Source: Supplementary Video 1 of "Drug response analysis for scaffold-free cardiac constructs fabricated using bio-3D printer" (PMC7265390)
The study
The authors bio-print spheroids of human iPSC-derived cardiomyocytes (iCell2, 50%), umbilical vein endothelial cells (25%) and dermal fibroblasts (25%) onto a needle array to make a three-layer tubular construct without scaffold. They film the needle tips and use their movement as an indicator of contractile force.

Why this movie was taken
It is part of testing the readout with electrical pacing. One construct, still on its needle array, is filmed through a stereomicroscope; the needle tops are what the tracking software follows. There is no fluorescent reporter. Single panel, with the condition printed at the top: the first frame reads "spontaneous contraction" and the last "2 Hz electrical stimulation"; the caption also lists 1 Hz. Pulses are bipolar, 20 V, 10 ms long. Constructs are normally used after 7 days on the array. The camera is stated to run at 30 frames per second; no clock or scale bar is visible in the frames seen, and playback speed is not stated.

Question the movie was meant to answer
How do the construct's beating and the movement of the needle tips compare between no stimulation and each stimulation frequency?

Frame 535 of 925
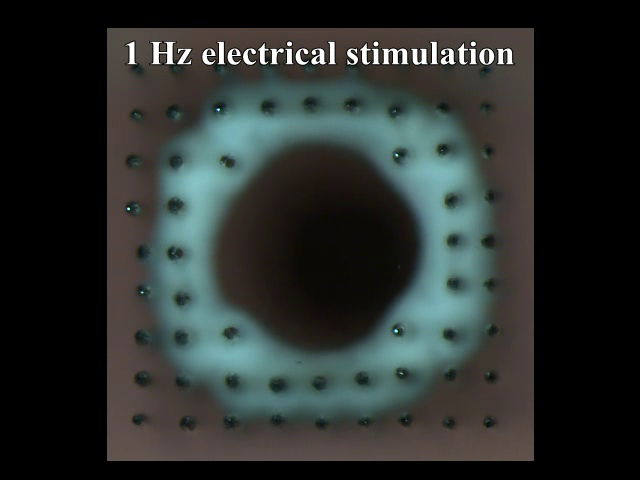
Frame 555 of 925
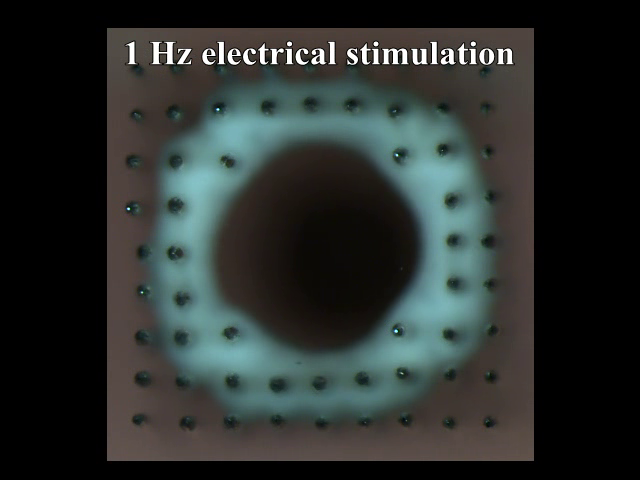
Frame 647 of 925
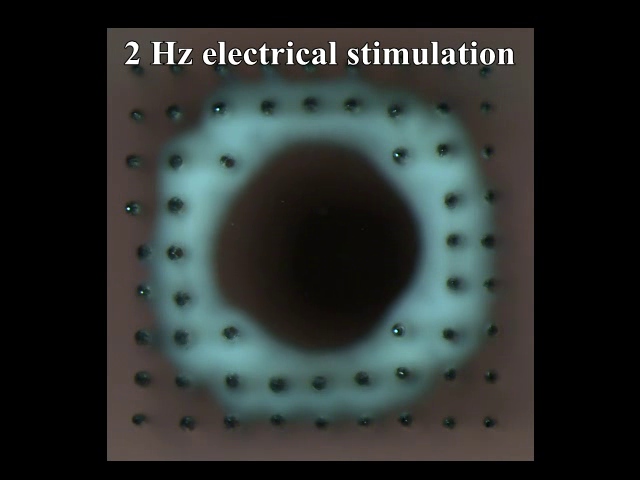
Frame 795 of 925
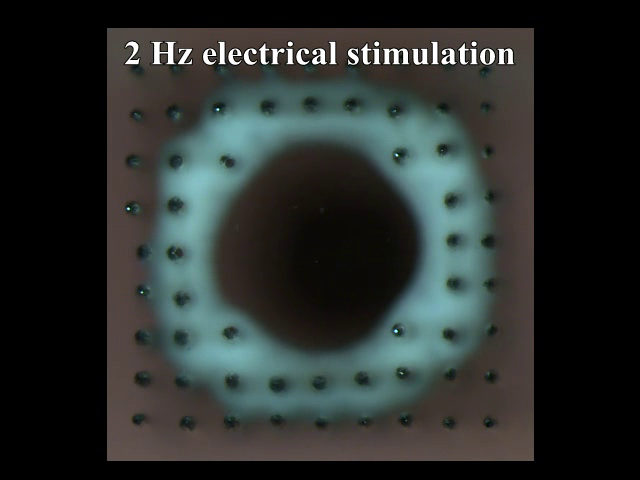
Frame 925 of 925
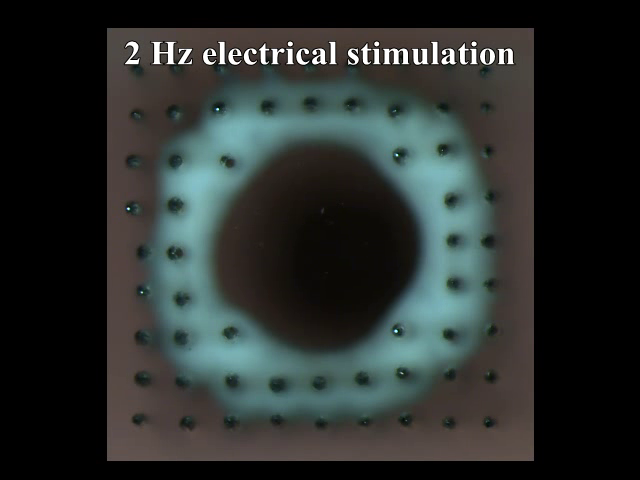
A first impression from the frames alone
At 2 Hz the ring beats with every presumed pulse, but force varies several-fold, first roughly alternating and later irregular. Seen (tracked in earlier notes): beats come about 15 frames apart, but tip pull ranges from about a sixth to nearly two-thirds of an unpaced beat. The order changes from strong-weak to less regular, with no progressive weakening. Unpaced beats agree within a few per cent, so tracking noise does not explain this. Established: alternans arises when calcium release or action potential recovery cannot keep up with rate. Inference: the loss of simple alternation might reflect different wall regions alternating out of phase, or some regions missing pulses. Summed needle motion would hide either as one weak beat.

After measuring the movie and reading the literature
Paced heart ring alternates strong and weak beats
In one printed ring of human heart cells, pacing once a second gives strictly alternating strong and weak beats and pacing twice a second gives smaller, less regular ones that vary together around the ring, and the source paper already plots this without naming it.

What could not be tested comes first: no pulse mark, calcium or voltage signal is visible, and neither of the two other movies opened has pacing. Cause and generality are open, and everything below is one construct.

The beat-to-beat variation is real. Four of four unpaced beats agree within 2%. At 2 Hz the ring contracts 19 times at a mean spacing of 15.04 frames, one beat per presumed pulse, while trough-to-peak pull, from the second beat on, runs from 0.06 to 0.58 of an unpaced beat with no downward trend. Only every second frame was available, but simulated equal beats sampled this way differ by at most 2.5%, and outer needles do not follow the beat sizes.

The instability does not begin at 2 Hz. At 1 Hz beats already alternate, in 8 of 8 reversals and with 17 of 17 usable tips larger on the same beats. At 2 Hz a large beat still tends to be followed by a small one, in the early and the late half alike (lag-1 correlation -0.82 and -0.81). So the reader's change from alternation to disorder is overstated; the main change is a smaller swing. Equally, strict alternation at 2 Hz is not shown: 13 of 16 reversals occur, which chance gives 14% of the time. Alternation with a few inserted intermediate beats fits, but is a description.

The proposed cause, regions out of step, is not what the tips show. Over the last 16 beats, 17 of 17 tips follow the mean of the others (r = 0.51 to 0.94), and five regions correlate at 0.85 to 0.94. Mechanical coupling through the ring could inflate this. Against it, on the first beat the left wall was weak while the right moved; that single beat lies beside a splice with duplicated frames. An apparent right-side weakness on the second beat vanished when measured from the resting level. On the weakest beats the left wall nearly fails, so local missed responses are not excluded.

The best explanation is ordinary rate-dependent mechanical alternans, mostly in step and less regular at 2 Hz. Recovery of calcium release or of the action potential is inferred. Pulse polarity switching could explain the 1 Hz pattern, less so the 2 Hz one.

The paper already plots this. Figure 5a shows the same sequence; 18 peak heights read by eye match my beats with r = 0.96. Its text mentions only reduced movement and incomplete relaxation. Figure 5c plots alternation at 43 C, which my tracking of the 43 C clip did not reproduce. Alternans in human iPSC heart-cell sheets is published (PMC11666346). Only the region check is added.

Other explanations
1. Regions out of phase (the reader's inference), about 10%. Against: 17 of 17 tips and five regions vary together over the last 16 beats. For: at beat 625 the left wall is weak (.06-.30) while right tips move; by 639 the left reaches .44-.76. Measured from the clip's end rest level, the right tips are similar on both beats (15: .55/.42, 18: .29/.36, 2: .48/.46), so this is left-side weakness on one beat beside a splice. The apparent right-side weakness at 639 in checks came from the trough-to-peak measure.
2. Some regions miss pulses (local block), about 10%. For: left-wall net values of .01-.10 on weak beats 655, 667, 697, 727 and 879. Against: all regions weaken on the same beats and the left wall also shows intermediate values. Not excluded.
3. Irregular stimulator or polarity switching from pulse to pulse, about 10%. Against: mean intervals 30.0 and 15.04 frames; Methods give fixed 990/490 ms gaps. Polarity switching could give the regular 1 Hz pattern; it predicts strict alternation at 2 Hz, which is not seen. No pulse record.
4. Sampling, tracking or codec artefact, under 3%.
5. Incomplete relaxation alone, under 5%.

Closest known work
Nearest: PMC7265390 (opened), the source itself, Fig. 5a, plotted but not named or split by region.
PMC11666346 (opened, passages): contraction and calcium alternate in human iPSC-cardiomyocyte sheets under isoproterenol, spontaneous or paced at 1.5 Hz; thapsigargin and ryanodine abolish it. Same phenomenon in human iPSC tissue; differs in needing a drug and low CO2.
PMC6296519 (opened, passages): same group, similar construct, 2 Hz bipolar 20 V; reports a faster beat; no alternans in the passages returned.
PMC7561267 (opened, one passage): model of calcium-release patterns; no direct match.
PMC3390356, PMC3630331, PMC3563653: abstracts only, leads on spatial pattern and calcium-release refractoriness.
Left as new: only the region-by-region check that the ring varies nearly as one, in one construct.

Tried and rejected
Aliasing from every-second-frame decoding: at most 2.5%. Out-of-phase regions over the last 16 beats: not supported. Right-left exchange in the first two beats: not upheld with an in-clip rest level. Strict period-2 at 2 Hz: not above chance by reversal count. Camera or array shake: outer tips do not follow. Progressive fatigue: r = 0.11. Preceding-interval effect: 15 Hz sampling too coarse. Blind tracking of other movies failed from drift and poor tip choice, replaced by checks. Folder other5 was tracked but not identified, so not used. Reopening the main file for missing frames was refused.

